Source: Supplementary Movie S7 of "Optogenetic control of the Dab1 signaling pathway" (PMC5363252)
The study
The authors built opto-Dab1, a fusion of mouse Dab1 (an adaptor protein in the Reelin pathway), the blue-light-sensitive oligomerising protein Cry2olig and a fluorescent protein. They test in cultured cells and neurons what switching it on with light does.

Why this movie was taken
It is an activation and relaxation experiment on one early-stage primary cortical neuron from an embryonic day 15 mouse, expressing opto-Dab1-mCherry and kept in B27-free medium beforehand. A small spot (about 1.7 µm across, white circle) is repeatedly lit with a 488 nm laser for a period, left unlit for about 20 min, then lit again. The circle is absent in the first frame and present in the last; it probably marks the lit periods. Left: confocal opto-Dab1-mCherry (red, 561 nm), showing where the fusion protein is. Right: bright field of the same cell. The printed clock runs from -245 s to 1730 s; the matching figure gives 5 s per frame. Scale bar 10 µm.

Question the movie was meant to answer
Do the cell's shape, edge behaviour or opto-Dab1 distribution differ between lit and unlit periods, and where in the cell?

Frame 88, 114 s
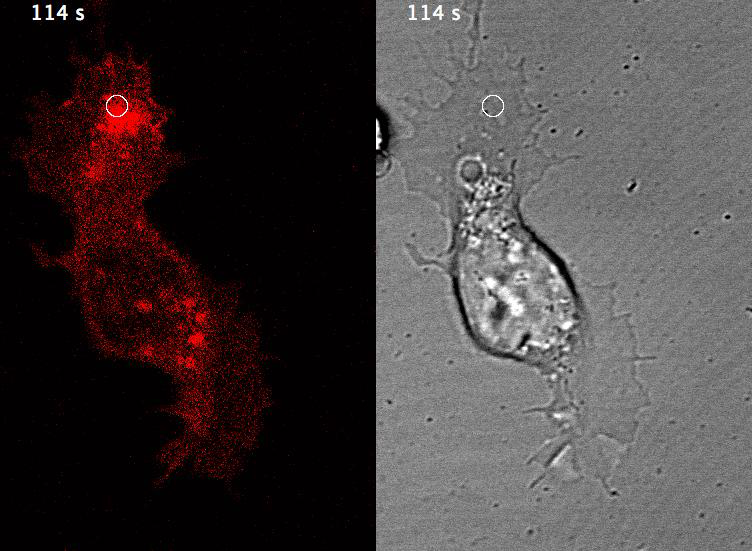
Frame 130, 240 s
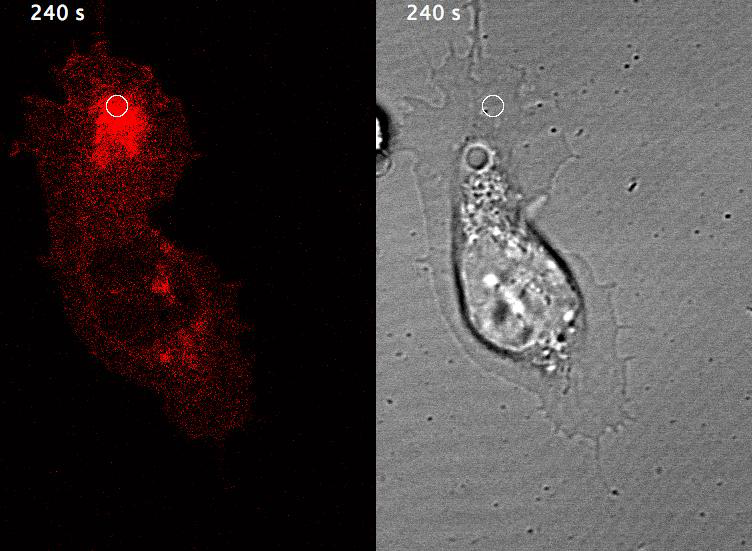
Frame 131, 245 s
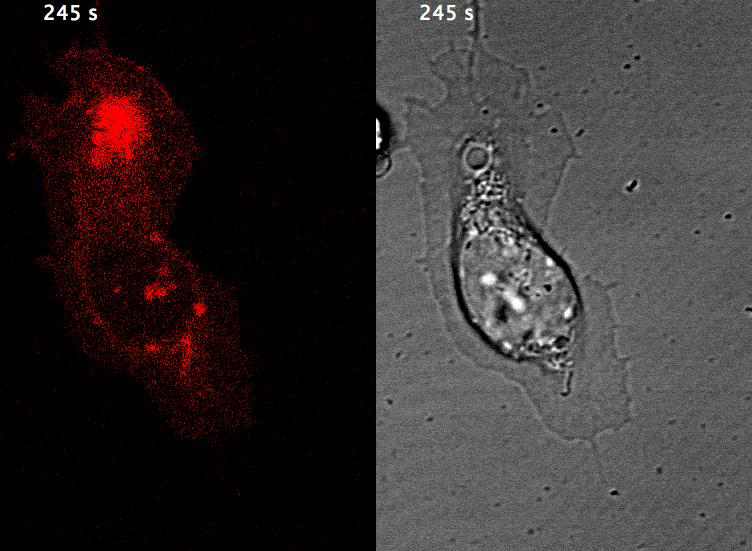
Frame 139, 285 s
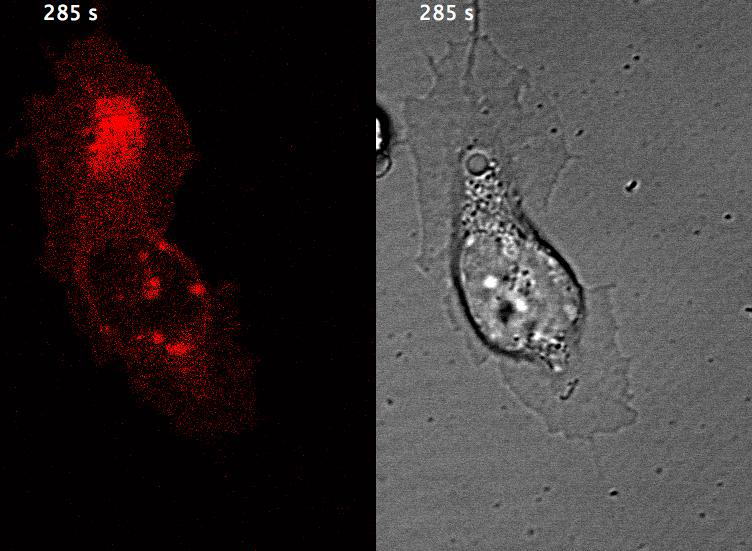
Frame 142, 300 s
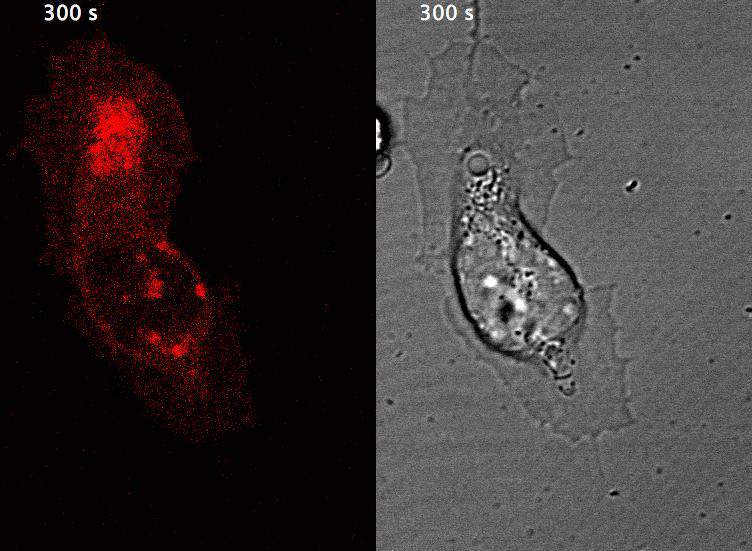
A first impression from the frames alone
The tail shrinks as the lit end spreads and recovers in the dark, suggesting long-range competition. In both lit periods the tail becomes small while the fan grows, and after the first it regrows once the fan collapses. My notes put the tail minimum near 340 s, close to the start of maximal front extension, so both seem to follow cell state more than the light itself. Diffuse opto-Dab1 in the tail also falls. Membrane tension, a limited actin or Rac supply, contraction, or depletion of a Dab1 pool that normally supports the tail could link the ends (all inference). The tail also remodels strongly without light.

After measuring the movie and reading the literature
Lighting one end quiets the neuron's other end
In one young neuron, both times light made one end spread, the far end shrank and nearly stopped moving, and it recovered in the dark after the first time; the authors already report and plot this.

No control on this kind of cell was available, so cause is untested: no light-only, mutant or moved-spot version of this neuron exists in the movies opened. What is seen is one cell, two lit periods and one dark recovery.

In the first lit period the lit end spreads from 158 to 214 um2 while the far tail falls from 106 to 56 um2. The tail also goes still. Its spikes and folds go, the edge becomes smooth, and edge turnover per micrometre falls from 0.49-0.65 to 0.22 um per 15 s, below the later dark minimum of 0.31. In the dark it becomes mobile again and regrows to 103 um2 by 700 s. The second lit period again takes it down, 103 to 44 um2. Bright-field outlines agree with the fluorescence mask.

Several measurements weaken this. The tail was at a spontaneous peak when the first light came on, so the fall is 37% against its pre-light mean rather than 50%. Before the second light the tail was already shrinking and slowing, and in that period focus worsens, so fading exceeds true shrinkage. With the tail cut nearer the cell body, none of 121 overlapping dark windows matches either lit fall; cut further out, up to 3 match the first and 9 the second. Without light the two ends are not convincingly anticorrelated, and the slow lag between them is zero.

The first reader's timing is roughly right: tail minimum near 325 s, front peak near 405 s. The tail stays quiet for about three minutes after light-off and revives as the front starts to waver. Following the front's state is one inference; slow release of the light-sensitive protein, half-time about ten minutes, predicts the same.

Opto-Dab1 moves from tail to front with the total constant, but a thinner tail would dim too. Tension, limited effectors and depletion cannot be separated.

None of five other movies repeats it cleanly. A COS7 cell retracts its rear but lacks a baseline and goes on retracting in the dark; a neuron lit at the soma keeps an active distant growth cone, against the claim.

The source paper already reports this, for this very cell: opposite-side retraction in the text, suppressed ruffling in kymograph r-s of Fig. 6f, and competition for PI3K and Crk plus membrane tension as possible causes. Fig. S2 adds nothing on the far side. Tension-linked coupling has since been tested with sensors in other cells. The remaining refinement is small and visible in Fig. 6f.

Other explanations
1) Whole-cell membrane tension or limited PI3K/Crk/actin (authors' proposal). For: coupling tracks front area beyond light-off. Against: no readout here. About 0.55 together.
2) Loss of opto-Dab1 from the tail as main cause. For: tail red falls to 0.4, front doubles, total constant. Against: a thinner, smaller tail also dims; nothing shows the tail needs the fusion. About 0.15.
3) Spontaneous remodelling coinciding with light. For: peak before period 1, decline before period 2, dark 240 s falls of up to 41 um2, and 3-9 of 121 dark windows match with the outermost tail cut. Against: 2 of 2, deeper minima, lowest edge motion. About 0.2.
4) Focus or threshold artefact. For: focus and fluorescence fall in period 2. Against: period 1 focus was best for most of the shrinkage; bright field agrees. About 0.05 as the cause of period 1; a real contributor in period 2.
5) Light damage or Cry2 alone. Against: recovery after period 1. Untested. About 0.05.

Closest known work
PMC5363252 (source, opened): same cell, same finding, same two suggested causes. Left over: size, timing and persistence after light-off.
PMC13279283 (opened): optogenetic PI3K or Rac at one side of HL-60-like cells activates Rho at the opposite side through membrane tension and mTORC2; same logic with sensors, different cell and tool.
PMC3911915 (opened): model of neurite branches competing for tubulin, with cited experiments where one branch grows as a neighbour retracts; growth of branches, not a lamella.
PMC3737352 (opened): PI3K photoswitch in neurons; its PIP3 imaging questions a global suppression of other neurites.
PMC4900667 (abstract only): tension as long-range inhibitor of actin assembly in neutrophils.

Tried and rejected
Threshold artefact: rejected with four thresholds and bright field. Smaller tail explaining lower motion: rejected by per-edge turnover. Bleaching: total red constant; drift small apart from a 4 px stage step near frame 330. Focus: rejected for the main part of period 1, partly upheld for period 2. Competition in the dark: not established. A front-first lag: not established (lag 0 s). Antiphase pulses during relaxation (about -0.55 at +10 s, null -0.33): few pulses, cyclic lags, not pressed. Depletion as cause: not separable from thinning.

